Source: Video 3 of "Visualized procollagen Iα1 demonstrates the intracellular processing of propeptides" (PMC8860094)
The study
The authors insert two fluorescent proteins into human type I pre-procollagen α1, the precursor of a main collagen chain, and film living cells to follow where its parts go. The precursor has a propeptide at each end (N-propeptide and C-propeptide) flanking the repeating structure domain that makes up the collagen itself.

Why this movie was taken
It follows the C-propeptide alone. The cells are NIH3T3 mouse fibroblasts expressing the construct Gr-CC, which carries GFP in the repeating structure domain and mCherry in the C-propeptide. Only the red mCherry channel is shown, so red marks the C-propeptide, whether still attached to the precursor or separated from it; the GFP is not displayed. Single panel with black side margins, several cells in view, Zeiss LSM780 confocal time-lapse. The caption gives ×10 magnification (the related figure says ×20). No clock or scale bar is visible in the frames supplied, and the frame interval is not stated.

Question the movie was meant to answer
Where in the cells is the C-propeptide signal found, and does its position change over time?

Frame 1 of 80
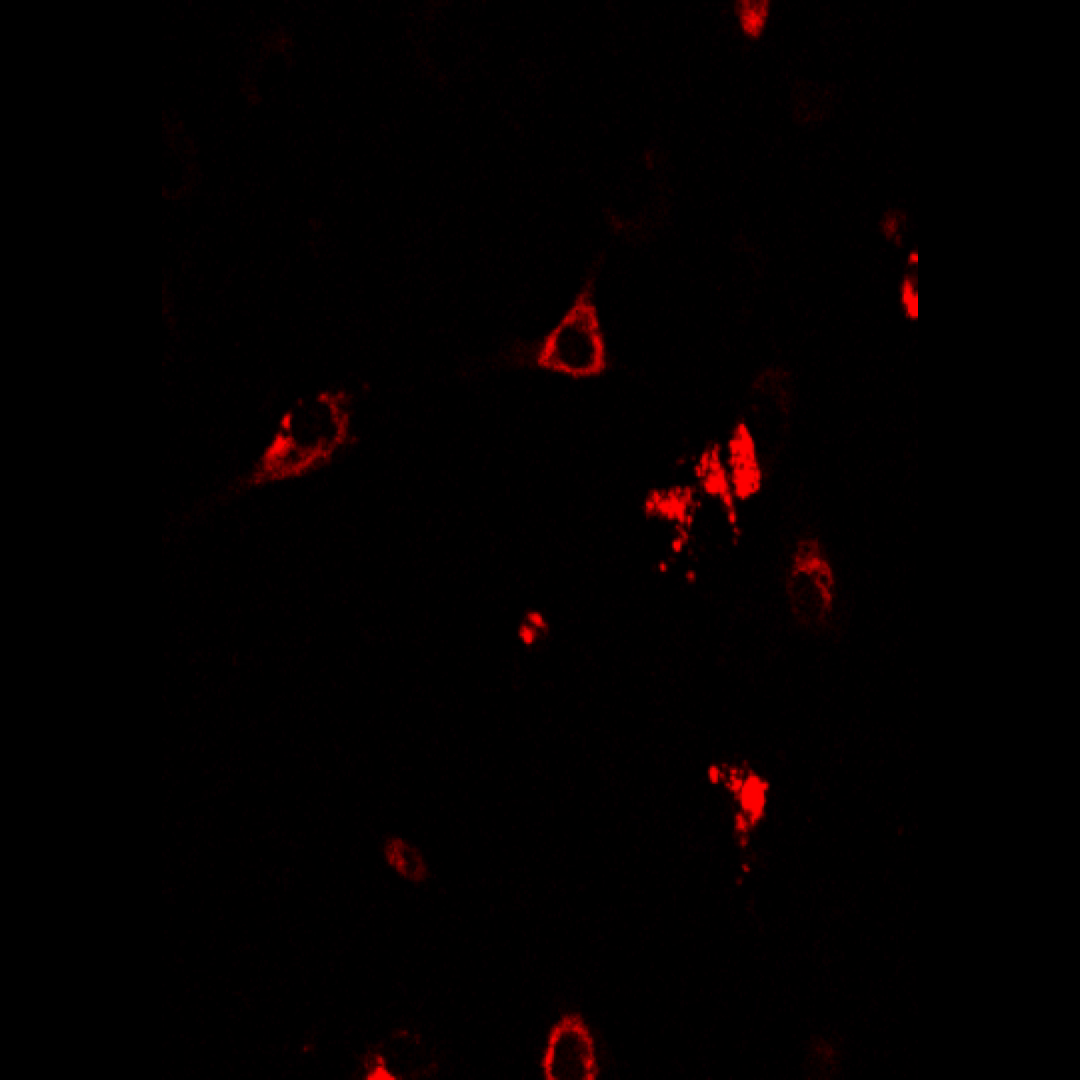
These fibroblasts are making type I procollagen α1 whose C-propeptide carries mCherry, and they are holding it in at least two kinds of internal compartment. In other work, the chain enters the ER, where C-propeptides select and align three chains so that the triple helix can fold from that end; procollagen then passes through the Golgi for secretion, and proteinases remove the propeptides, classically around or after export. The movie probes where the C-propeptide goes along this route, although mCherry alone cannot distinguish attached from cleaved propeptide.

Several cells, including the triangular one, hold C-propeptide in a mesh-like cytoplasmic ring that tapers into their processes and leaves the nucleus dark, as expected for precursor filling the ER. Others concentrate it in intense clumps with scattered puncta; the elongated cell with a dark nucleus shows both, a reticular ring and a brighter patch on one side of the nucleus. The clumps could be Golgi and post-Golgi carriers, overexpressed protein stalled in the ER, or lysosomes, where mCherry resists acid and would persist; without organelle markers I cannot choose. Expression varies widely, with some cells barely detectable, and no labelled fibres or extracellular deposits are evident, though secreted propeptide could simply diffuse away.

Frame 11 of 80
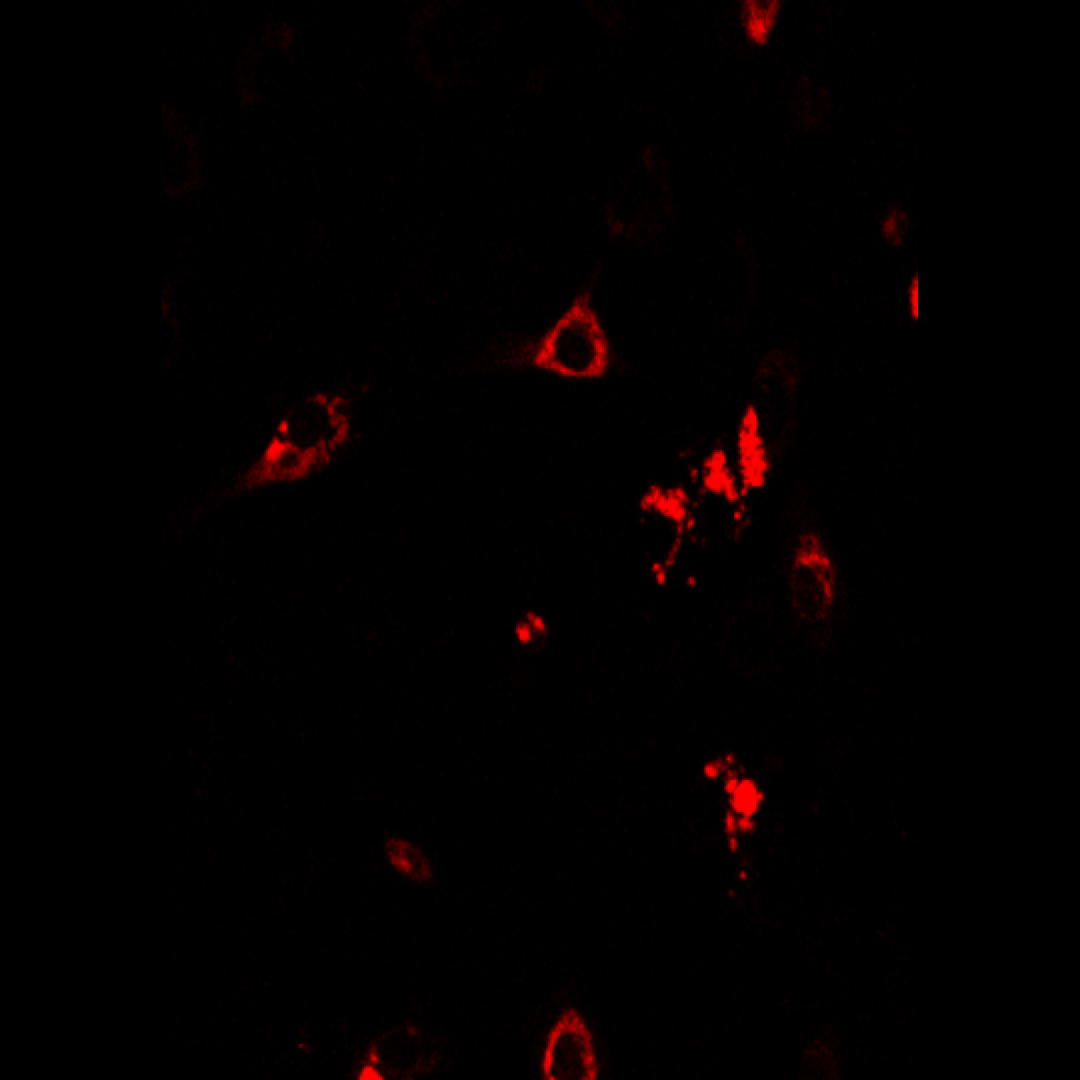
The cells that concentrate C-propeptide in clumps are moving its compartments around, while the reticular cells keep theirs largely in place. In the clustered group, bright puncta beneath the leftmost clump travel away from it, meet a spot that was already at the far end, and leave a curved file of smaller puncta behind them. This ordered, directional movement suggests membrane-bound carriers or lysosomes hauled by motors along microtubules. It makes immobile ER aggregates a weaker explanation for these puncta, though not for the large clumps. Whether the meeting puncta fuse or merely sit together is unresolved, and none can be seen leaving a cell.

The neighbouring tall clump becomes longer and narrower, and the large mass in the lower cell becomes rounder, probably through packing of compartments or cell shape change. The triangular cell retains its perinuclear, ER-like ring and its total signal rises by about a tenth, so no shift of C-propeptide from ER to puncta is evident; precursor may be building up, or more ER may lie in the focal plane. The elongated cell's bright patch tightens slightly within a network that stays reticular. A bright cell at the right margin slides mostly out of the field, so its falling signal is not loss of C-propeptide.

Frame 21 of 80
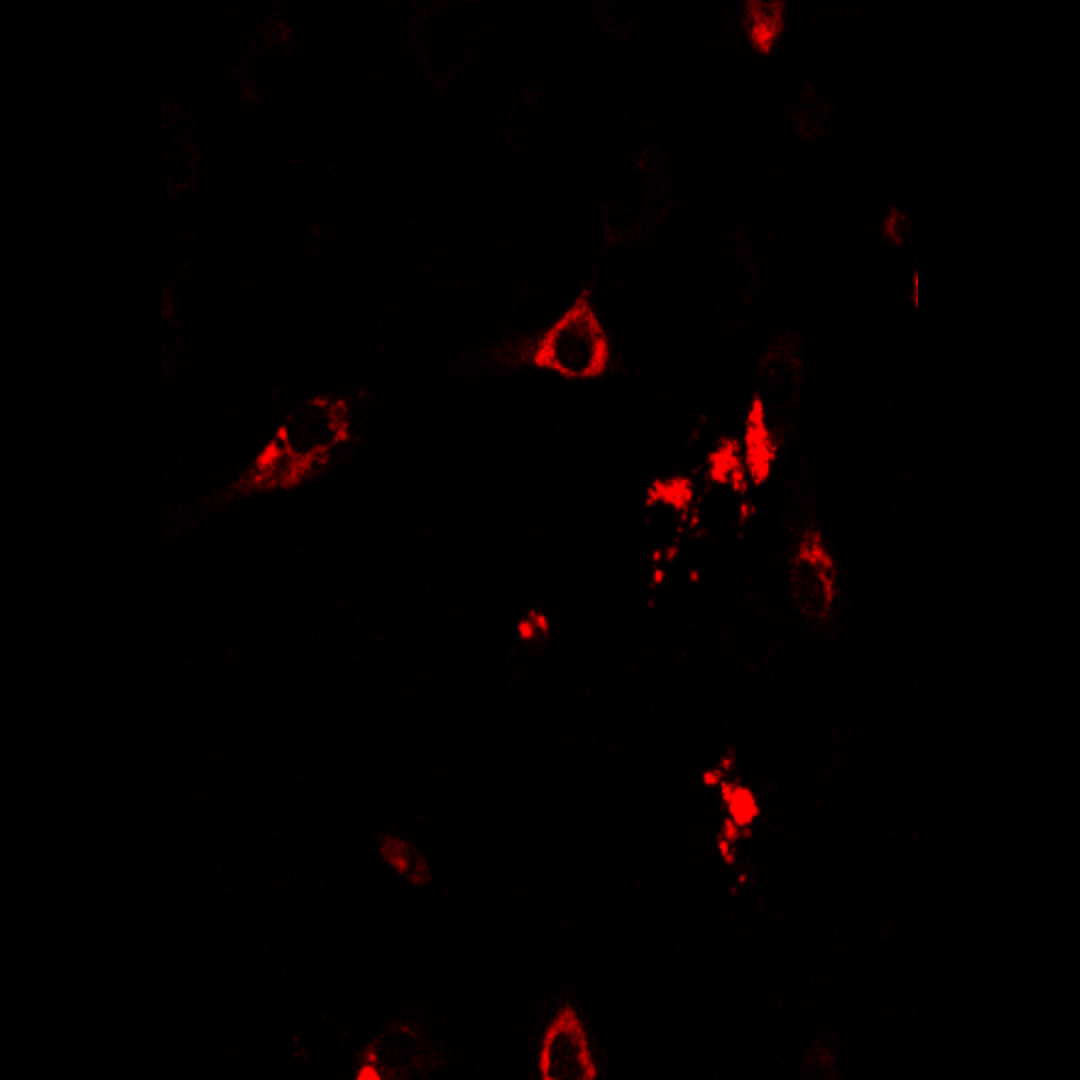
The clump-bearing cells keep rearranging their C-propeptide compartments without emptying them. Beneath the leftmost clump, the file of puncta is remodelled rather than simply pushed outward. The two far-end puncta that touched earlier have parted, which argues that they had docked or passed rather than fused. A fainter punctum appears beyond them late in the interval and then holds its place, while a nearby punctum barely moves. Uneven movement of this kind fits carriers or endolysosomes that pause and restart on microtubules. The faint punctum could be newly arrived cargo or could have entered the focal plane, and its position relative to the cell edge is unknown, so it is not evidence of secretion.

The tall clump becomes more tapered, and the lower cell's large mass shifts slightly but stays compact. The triangular cell keeps its ER-like ring and gains about another tenth in total signal, whereas a dim ring-bearing neighbour beside the clustered group stays level. Synthesis may therefore be outpacing export and degradation in the triangular cell, although thickening of the cell in the focal plane could contribute.

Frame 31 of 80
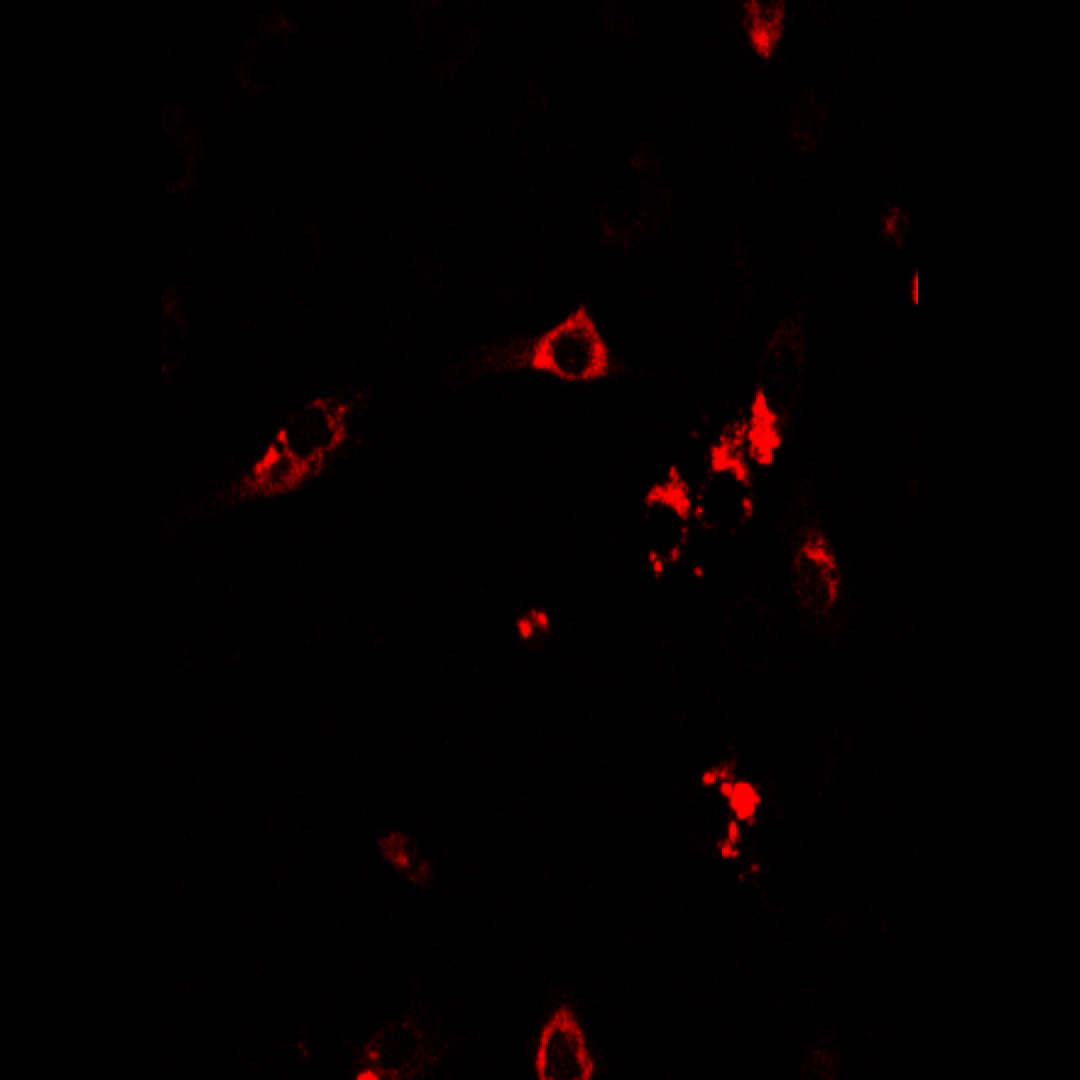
The clump-bearing cells are redistributing C-propeptide around what are probably their nuclei, with no net outward flow. Puncta now border rounded dark areas below the leftmost and middle clumps, most clearly the middle one, so the "file" described earlier is better read as compartments skirting a nucleus, with the clump to one side. That layout suits Golgi-associated carriers or endolysosomes gathered near the microtubule-organising centre, although stalled ER remains possible for the clumps.

The leftmost cell's far-end puncta draw back toward the clump and end up side by side, suggesting that transport is bidirectional. The faint punctum beyond them fades and is gone by the end; it may have moved inward or left focus, so its loss does not show secretion. The tall clump shortens and broadens at its base, reversing its earlier narrowing, as expected if compartments shift within a flexible cluster.

The triangular cell's upper tip shortens, but its ER-like ring persists, so C-propeptide is still not visibly clearing from it.

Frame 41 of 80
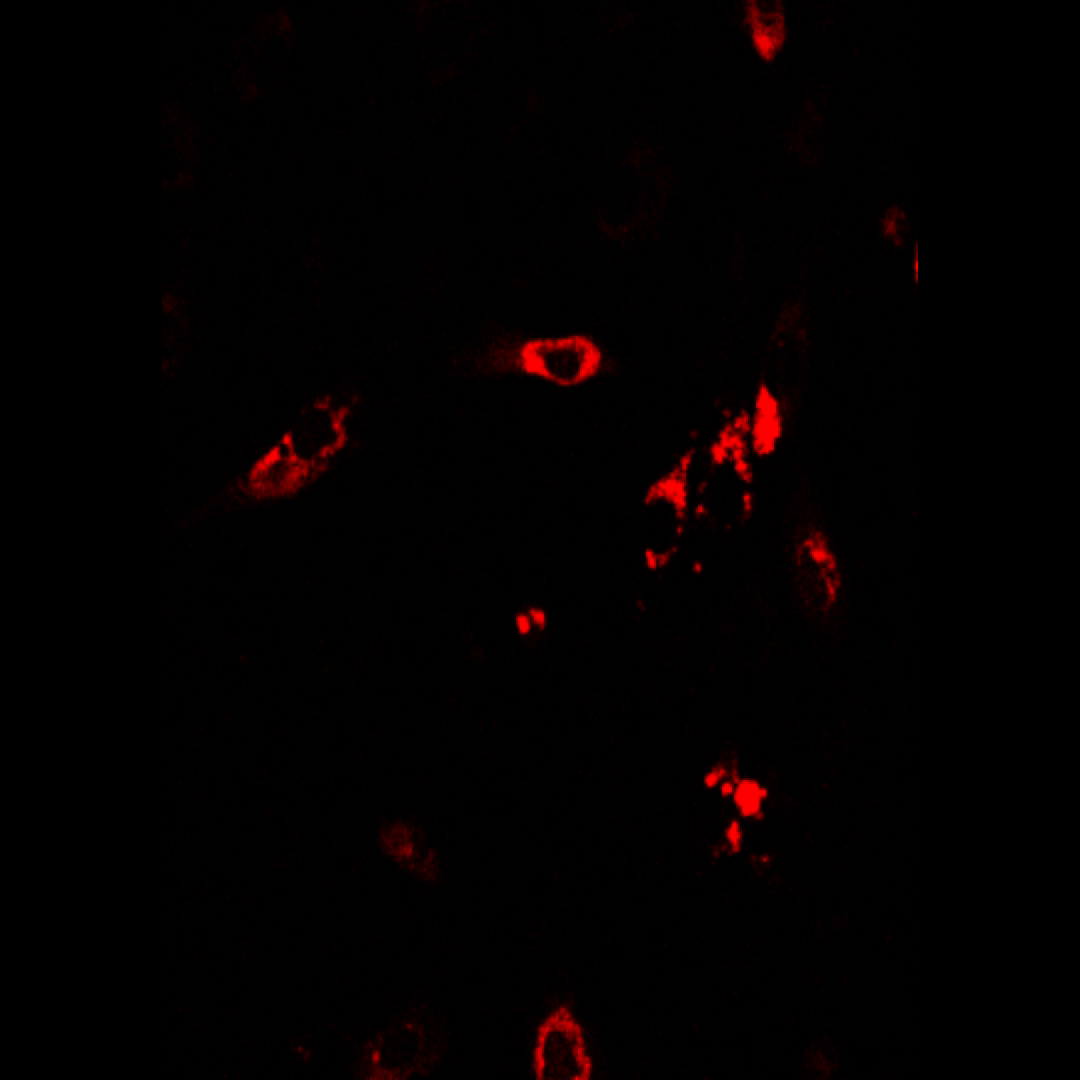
The triangular cell is changing shape and its ER appears to be carried along, so C-propeptide changes position there without visibly changing compartment. Its upper corner withdraws, mostly in the first half of the interval, and the cell body shifts toward its main process, leaving a flatter ring drawn out along that axis around a flatter nucleus. Actomyosin-driven retraction of a protrusion is the likely cause. The brightest parts of the ring gain almost a fifth, yet the cell's total signal rises by only about 4%, so this brightening is mostly packing of ER into less space. I can resolve no puncta budding off.

In the clump-bearing cells, compartments keep shuffling. The leftmost clump extends a narrow arm toward its middle neighbour, while its far-end puncta consolidate into one bright body with a short tail. In the first half, faint puncta appear beyond that body and are found progressively farther out, which supports outward transport, though not secretion. The tall clump becomes smoother. The lower cell's trailing puncta gather into a rod as a knob parts from its main mass. A dim lower-edge cell loses its bright clump past the field boundary, which is not loss of cargo.

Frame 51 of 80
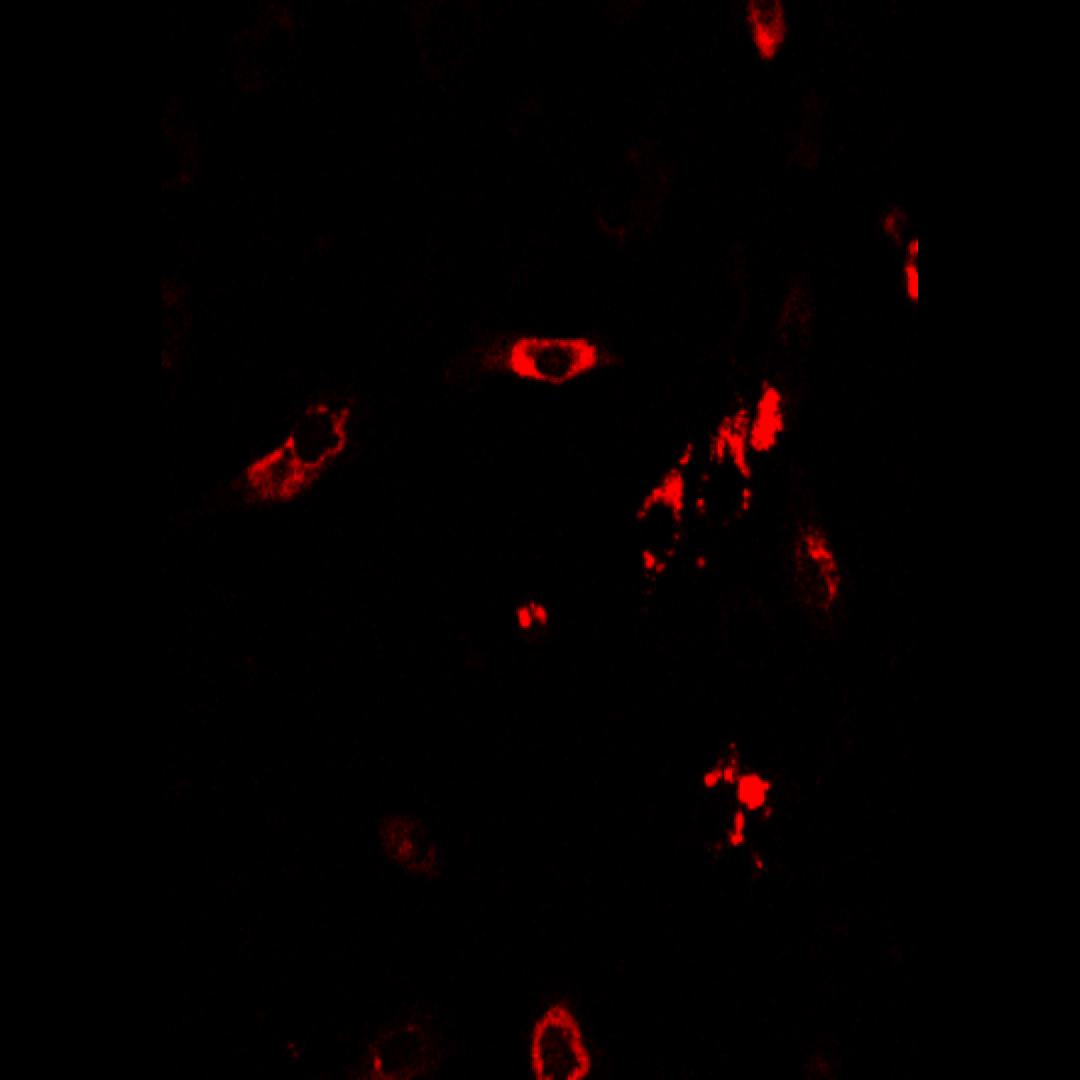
The clump-bearing cells are loosening the edges of their C-propeptide stores into strands and beads while the dense cores persist. The leftmost clump's arm breaks into a row of puncta, and others line the opposite side of the probable nucleus. The consolidated far-end body separates into smaller puncta, so that gathering was reversible and more likely clustering than fusion. The faint punctum beyond it is lost as fainter ones appear closer in, which fits bidirectional traffic or focus changes and still shows no secretion. The middle clump is drawn into strands, probably along microtubules.

The triangular cell's ER-like ring becomes more spindle-shaped, thickening on the side away from its main process, where faint signal now extends, while the nucleus and ring move the other way, toward the main process. The faint extension may be a second process or a tail drawn out behind a moving cell body. The elongated cell loses most of the faint signal in its long process, as if ER were withdrawing toward the nucleus.

At the right margin, the bright cell that had been reduced to a sliver moves back into the field, so its rising signal is not new accumulation.

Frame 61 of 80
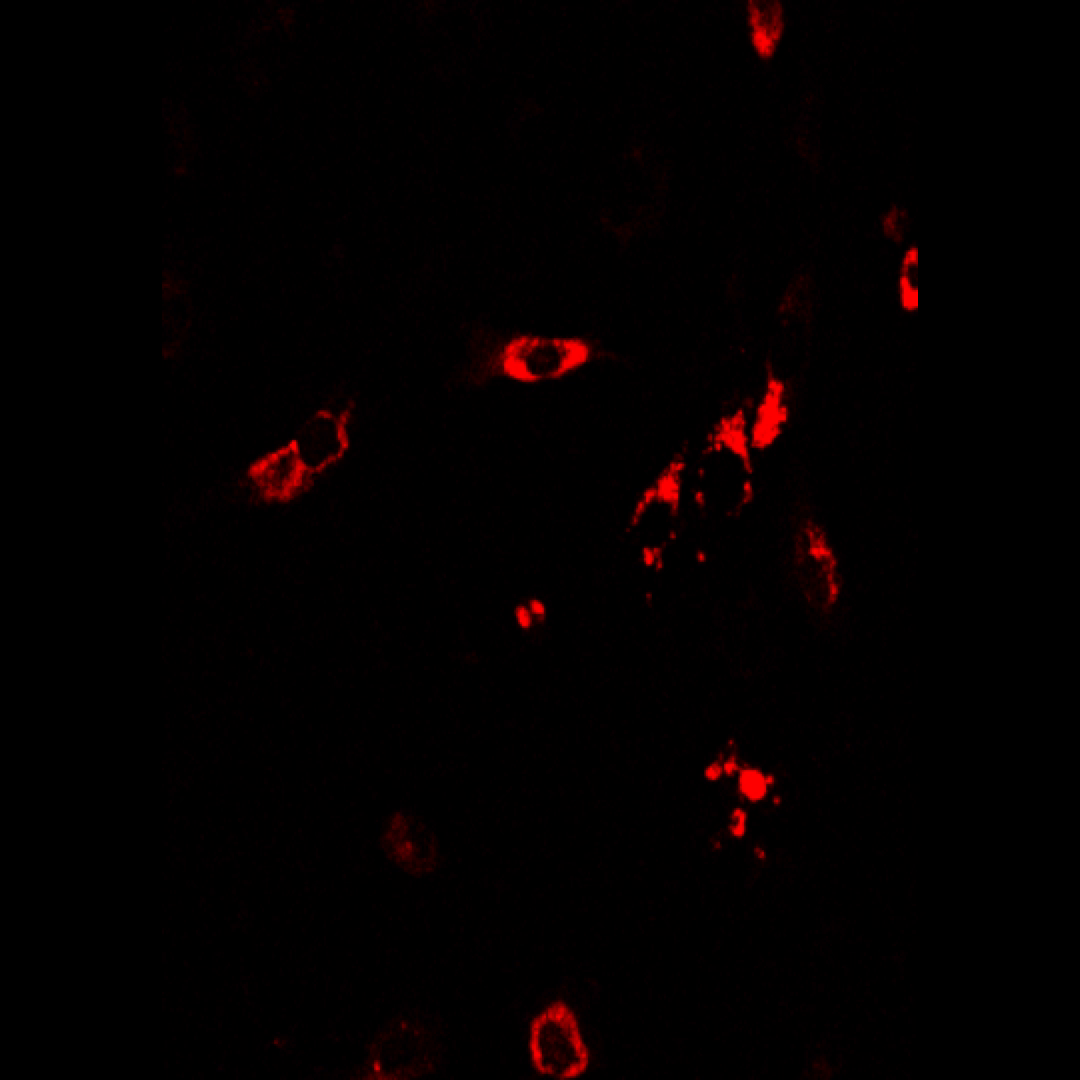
The clump-bearing cells are drawing some dispersed C-propeptide compartments back toward their stores while extending others. The middle clump's strands gather into a denser mass that keeps a tail along the probable nucleus, and the beads in the leftmost clump's arm partly rejoin it. The loosening described earlier was therefore reversible. The leftmost clump also extends further around the opposite side of its nucleus, and the tall clump grows a thin tip late in the interval, probably as compartments are pulled along microtubules. In the lower cell, the main mass shrinks by about a tenth but stays bright and apart from the trailing puncta.

The triangular cell's nucleus and ring keep moving toward its broader, faintly labelled side, while the faint process behind them thins and lengthens, so that process is probably a trailing tail. The elongated cell packs its C-propeptide into a denser block on the side of the nucleus facing its former process: the bright area grows by over a third while total signal changes little, suggesting that its ER is compacting. At the right margin, bright compartments now curve around a dark space, probably a nucleus, supporting cell entry. C-propeptide is still moving within cells without visible depletion over this interval, but continued synthesis could mask secretion.

